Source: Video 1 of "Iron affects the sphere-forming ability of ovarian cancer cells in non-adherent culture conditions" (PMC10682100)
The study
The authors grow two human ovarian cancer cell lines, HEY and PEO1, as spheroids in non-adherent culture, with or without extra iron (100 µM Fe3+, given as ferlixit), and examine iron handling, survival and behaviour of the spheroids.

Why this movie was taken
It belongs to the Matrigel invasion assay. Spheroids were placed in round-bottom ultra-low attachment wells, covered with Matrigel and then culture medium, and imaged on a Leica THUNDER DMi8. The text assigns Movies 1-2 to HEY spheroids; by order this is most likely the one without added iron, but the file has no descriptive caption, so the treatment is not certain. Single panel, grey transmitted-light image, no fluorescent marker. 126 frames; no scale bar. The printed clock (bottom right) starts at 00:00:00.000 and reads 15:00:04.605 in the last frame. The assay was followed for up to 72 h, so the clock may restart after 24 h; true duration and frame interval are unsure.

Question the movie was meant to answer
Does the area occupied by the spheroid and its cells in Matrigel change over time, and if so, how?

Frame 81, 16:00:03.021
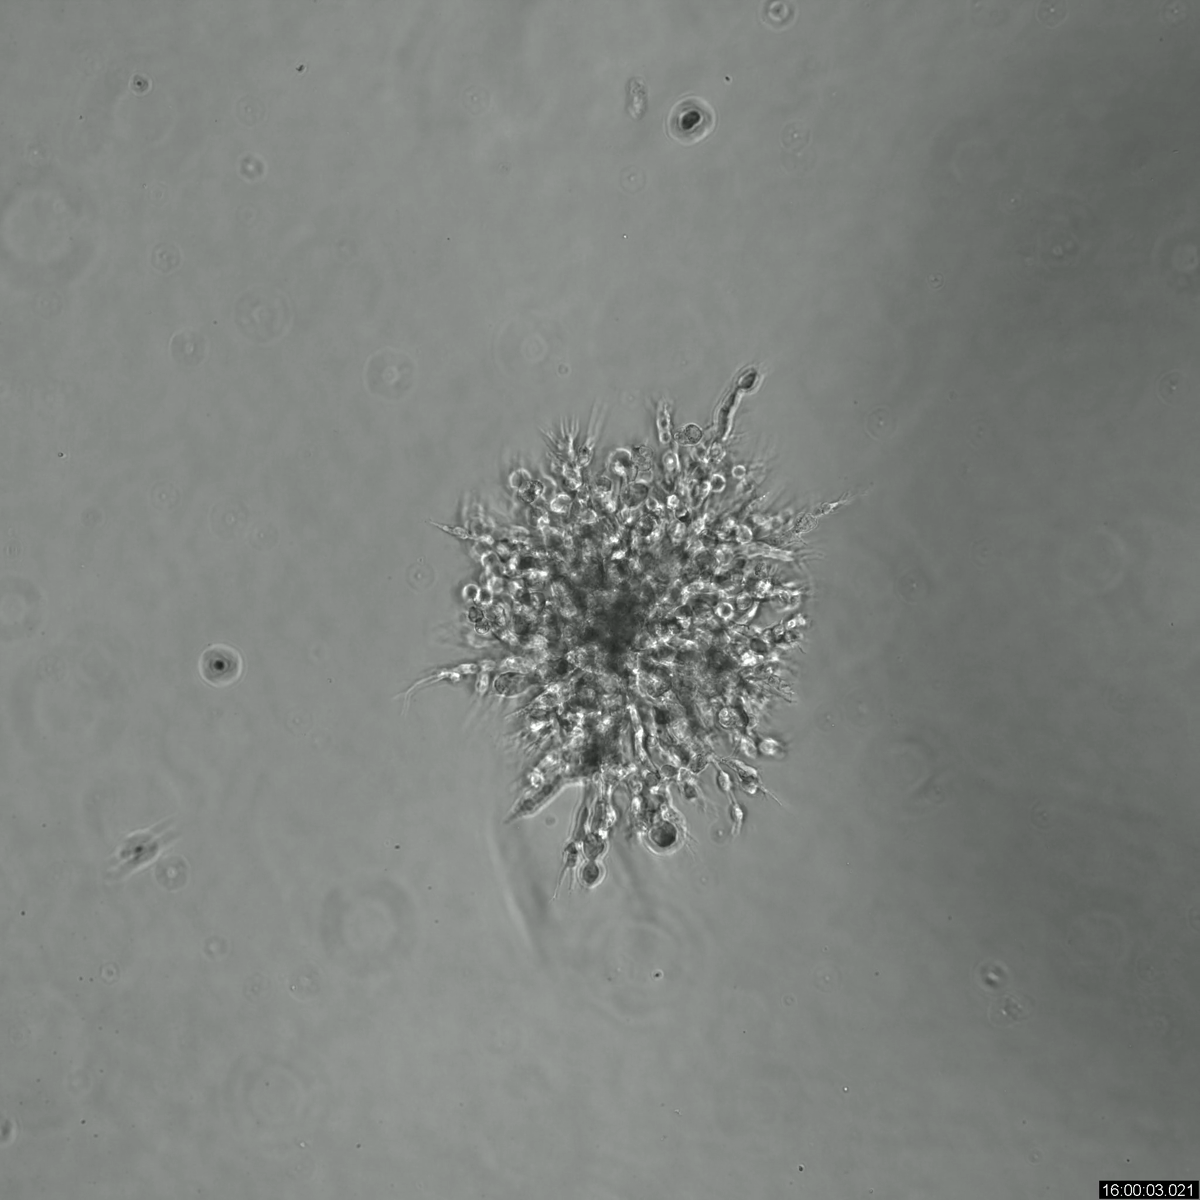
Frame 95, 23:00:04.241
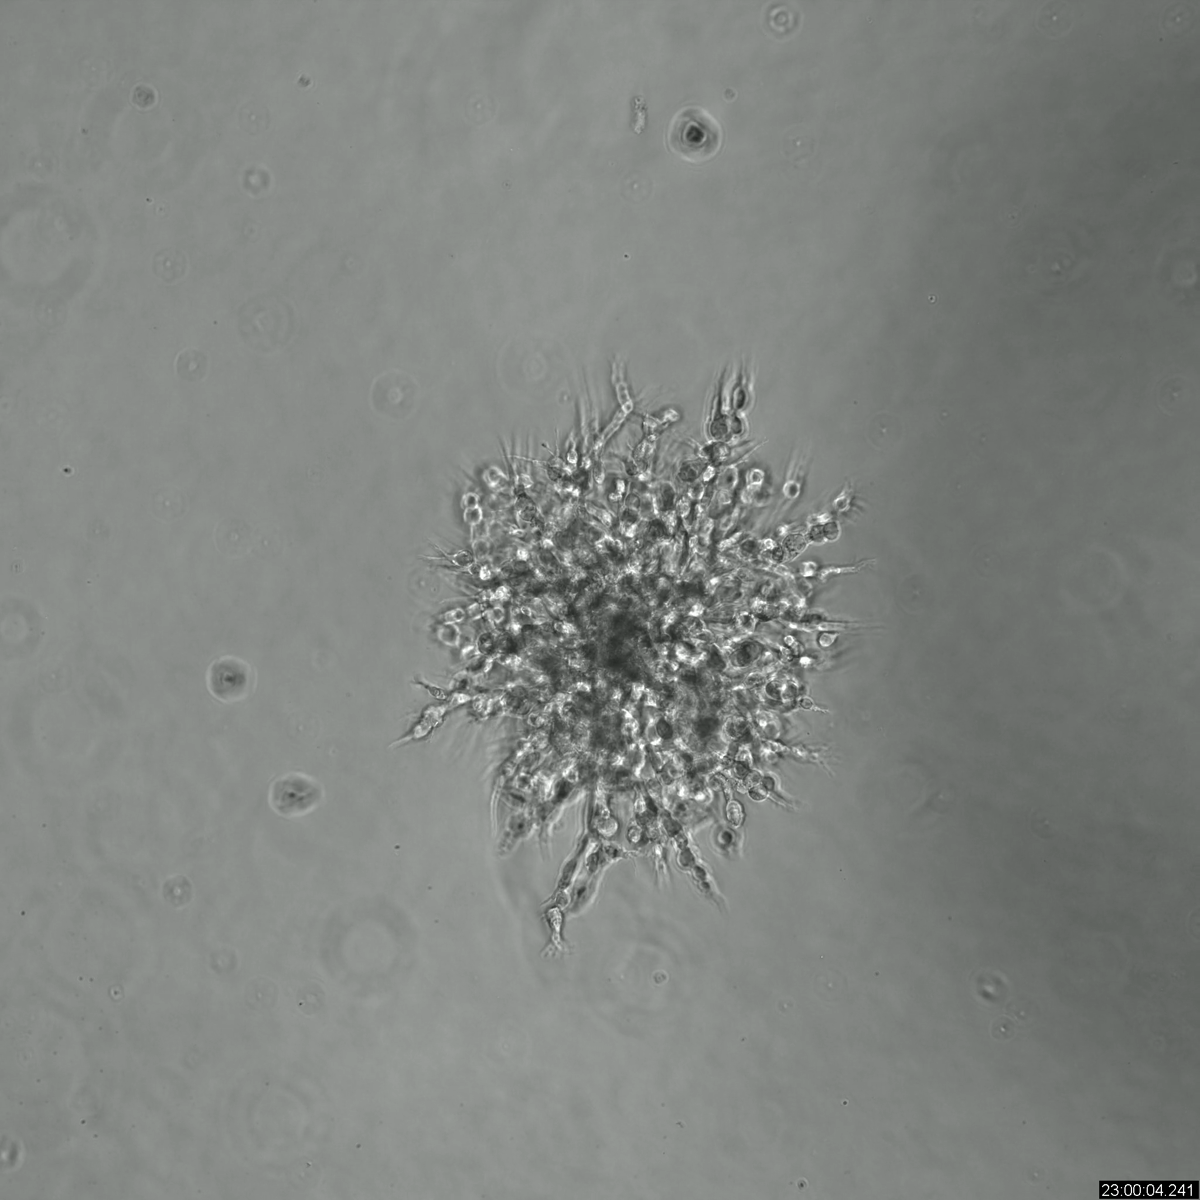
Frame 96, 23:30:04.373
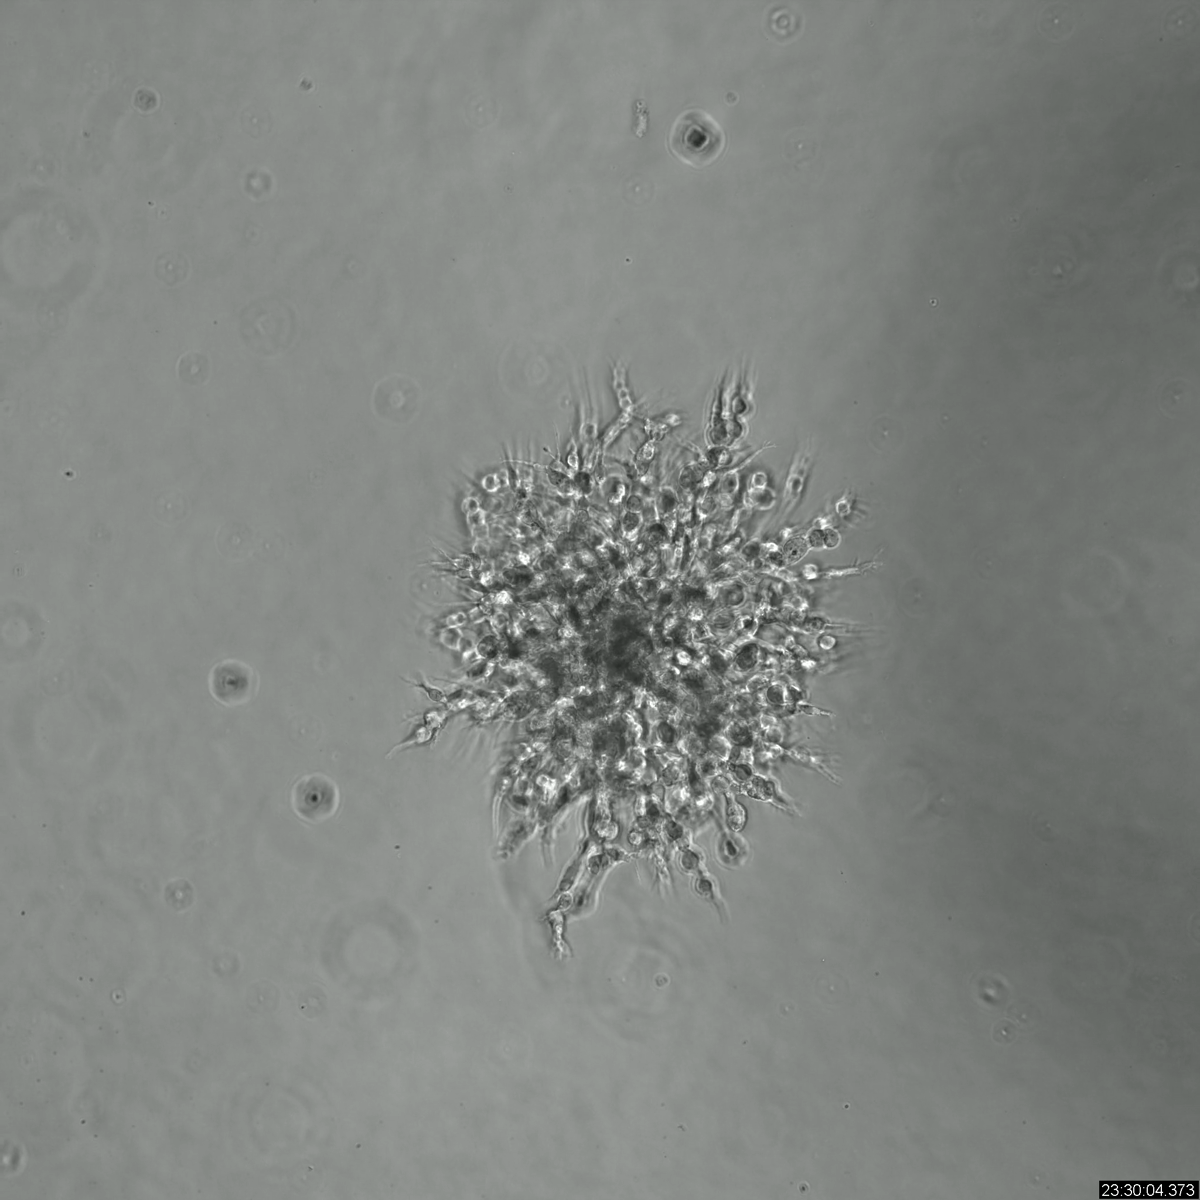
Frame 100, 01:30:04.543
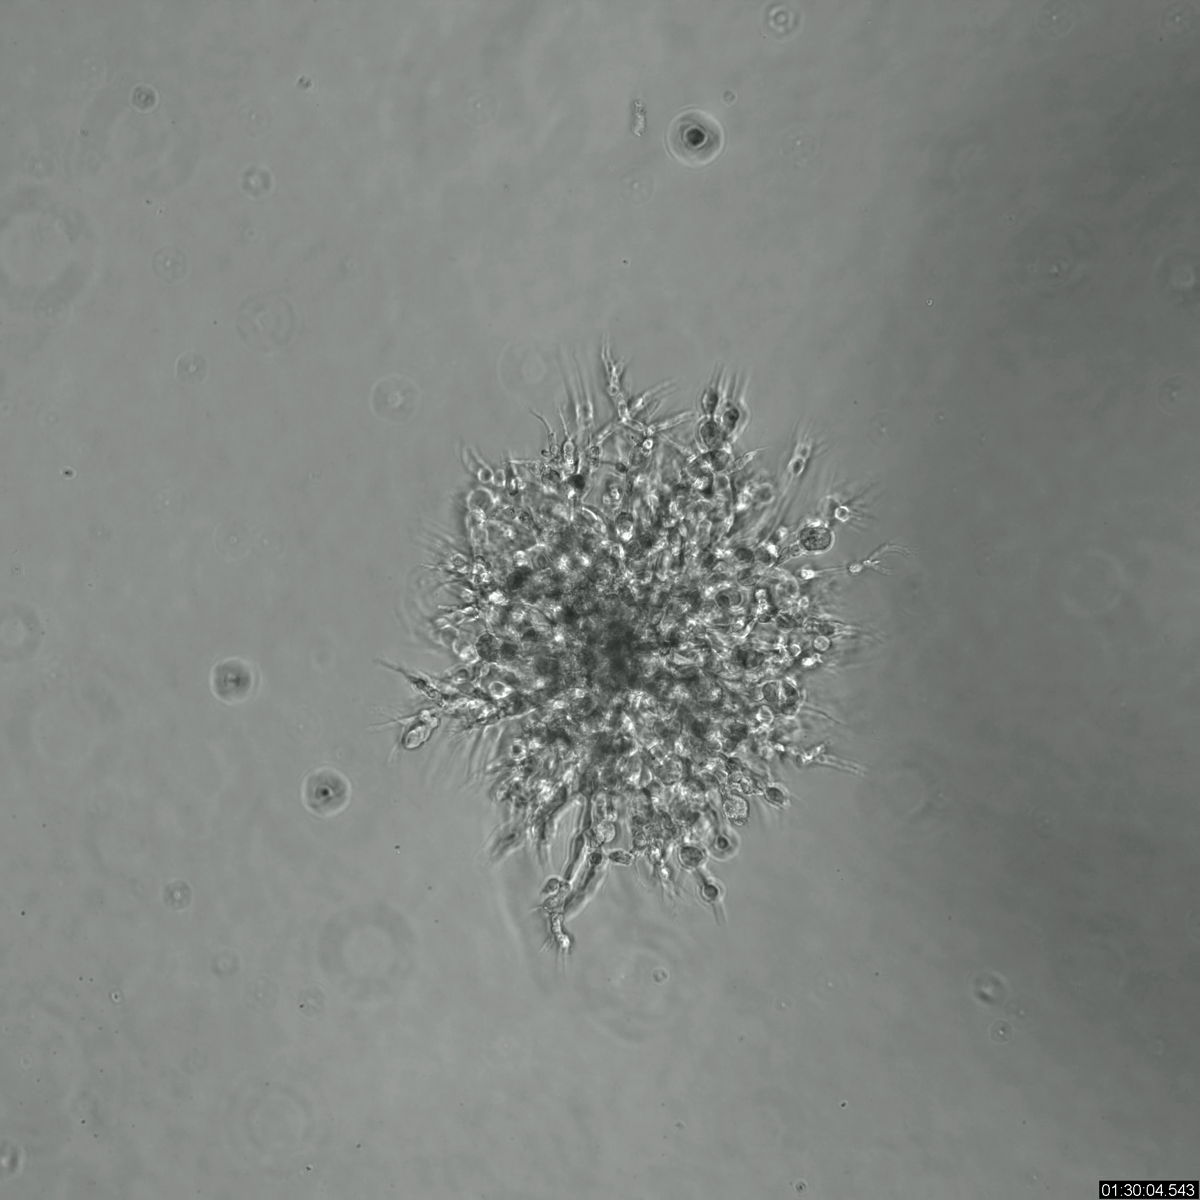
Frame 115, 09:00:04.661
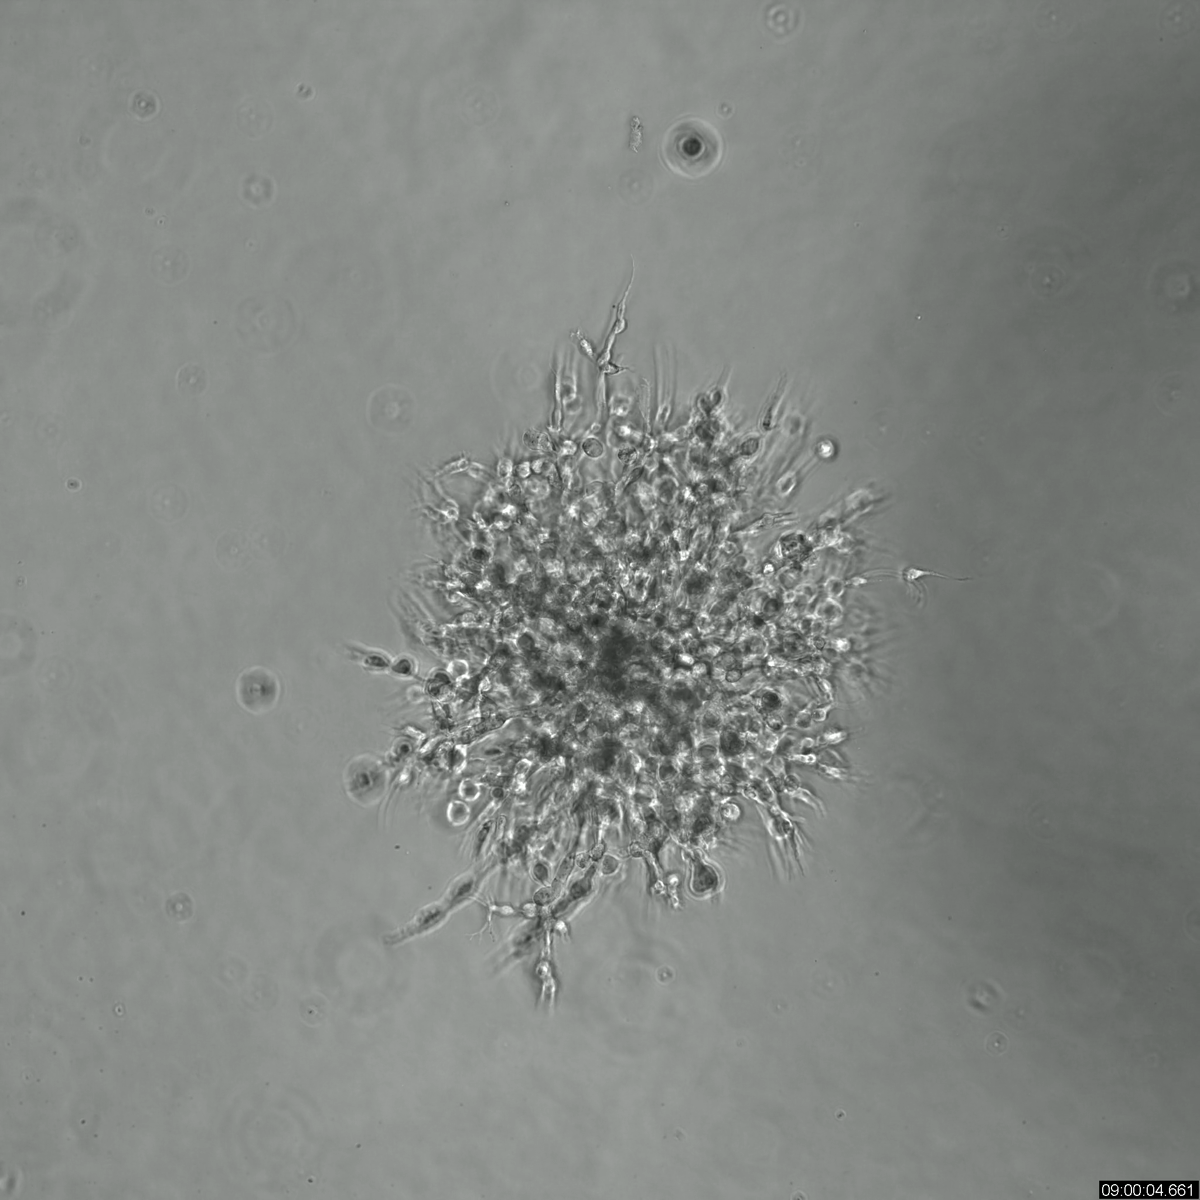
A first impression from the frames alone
An escaped cell turns back, then rounds up and nearly stops. Seen: the cell crawls away, lengthens markedly at frames 83-86, moves back quickly at about frames 90-96, then becomes round and only creeps inward. Its fast return cannot be gel pull, because the neighbouring lone cell moves far less; its later creep is closer to passive displacement. The return path appears offset from the outgoing one, so it may not be following its own track. Inference: the spheroid may provide a soluble or mechanical cue such as a strain gradient, or the cell reversed by chance.

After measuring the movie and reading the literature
Escaped tumour cell turns back towards its spheroid
In one movie, one of two escaped ovarian cancer cells crawled away from its spheroid, reversed its front, crawled straight back and rounded up near the rim, which is a clear single example of the U-turns already described for other cancer cells.

What cannot be decided comes first: nothing here tests whether the spheroid attracts its escaped cells. That needs many cells, depth and perturbation. Two cells were seen to detach in this movie; one crawled back, one did not.

The one return is real. A single HEY cell can be followed from the lower-left rim at frame 67 until it meets the rim again. The field drifts by about 40 px while sensor dust stays put, so positions were corrected with defocused rings. The cell runs outward at 33 px/frame (30 min per frame), reaching 583 px from the spheroid centre at frame 85. It comes in at 25 px/frame over frames 90-96, nearly straight, while the nearest lone cell moves under 4 px in total. Gel pull or drift cannot explain that. The return is slower than the exit.

The turn is visible. From frame 80 a thin process grows on the spheroid-facing side; a dumbbell follows at 86-89; then the body moves into the process. This is a front-rear switch. At frames 92-94 the return lies 51-63 px beside the outgoing track. Near the turning point the two paths are closer, about 26 px at frame 90 from the listed positions, so partial reuse of its own path is not excluded, and depth is unknown.

At frame 96 it becomes round and moves 25 px in eight frames, against 9 px for the lone cell and 0.3 px for a more distant one. Gel displacement near the rim and residual crawling were not separated. A stage step and flicker at 95-101 coincide with the rounding. At 111-117 a rim strand touches the cell, and at 118-122 an outward strand tip occupies the place: the cell revived, or was covered by another.

The heading lies within two degrees of a hand-set centre, which fits guidance, but reversing a near-radial exit points roughly home by itself. No cell clearly detaches in the iron-treated HEY movie, where a tethered leader shortens; the PEO1 movies cannot test the point.

The passages read in the paper give invaded area only; Figure 2D at 48 h appears to show the rounded cell as an unmarked dot. U-turns in Matrigel, including from spheroids, are described for glioblastoma, where the overall bias is outward. What remains is one well-documented ovarian example of a known behaviour, with its cause untested.

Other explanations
1. Soluble attraction to the spheroid: 12%. For: well-aimed return. Against: same cell ran away for about 8 h; 1 of 2 detached cells and 0 of 2 lone cells crawled in.

2. Mechanical (strain) guidance: 8%. For: the lone cell moves 37.6 px inward over 96-120, so gel pull probably grows late. Against: only 3.8 px during the return itself.

3. Passive pull or drift: under 2% for the return; a possible main cause of the later creep, although the top lone cell hardly moved (0.3 px).

4. Reuse of its own tunnel: 5%. For: the turn starts on the last outward stretch, and the offset is only about 26 px at frame 90. Against: 51-63 px at 92-94. Depth unknown.

5. Different cell entering focus: about 2% (continuous track).

The remainder is unassigned. Separate question, the rounding: disturbance at 95-101 about 20%; cell death about 25% (later strand tip at that spot argues for survival, but a rim cell growing over it would look the same).

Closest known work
Nearest: PMC9424244 (opened, selected passages). U87-MG glioblastoma from spheroids or singly in Matrigel. Same: cells leave strands singly, persistent motion, section 'Cells do occasional U-turns', and U-turns cited for fibrosarcoma and for U87-MG in a similar spheroid assay. Differs: they attribute U-turns to degraded tunnels and find a net outward bias. Left as new: only the ovarian HEY example, with rounding beside the rim and contact by a strand; I found no description of that sequence in the passages read.

PMC9576788 (opened, selected passages): light-triggered reversal of MDA-MB-231 through RhoA/SWELL1/Cdc42. Same: stop and polarity reversal. Differs: induced, on 2D or in channels.

PMC6137025 (opened, keyword passages): ovarian organoids, 84-89% of detaching single cells die quickly. Differs: no return in the passages read; it is relevant to the death rival.

PMC7153896 (abstract only): depolarisation and opposite repolarisation on microlanes. Differs: 1D confinement.

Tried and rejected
Segmentation merged the cell with a ring at 78-91; centroids for 77-91 were read by hand from a check. Automatic tracking failed from frame 105, so no speeds after 104. Fixed-template speck tracking lost its targets and was replaced by chained tracking, in which one ring had a minimum correlation of 0.12. The core-registration check crashed, so the 95-101 disturbance rests on region differences. The path-offset calculation left out outgoing frames 78-85; its values for 90-91 are withdrawn as overestimates. The second detached cell was judged by eye, not drift-corrected. Attached structures that shortened (leader strand frames 22-64; Video 2 leader) and a compacting PEO1 group in Video 3 are not counted as returns. Title/abstract searches found no direct match. No tool calls remained for further tests.

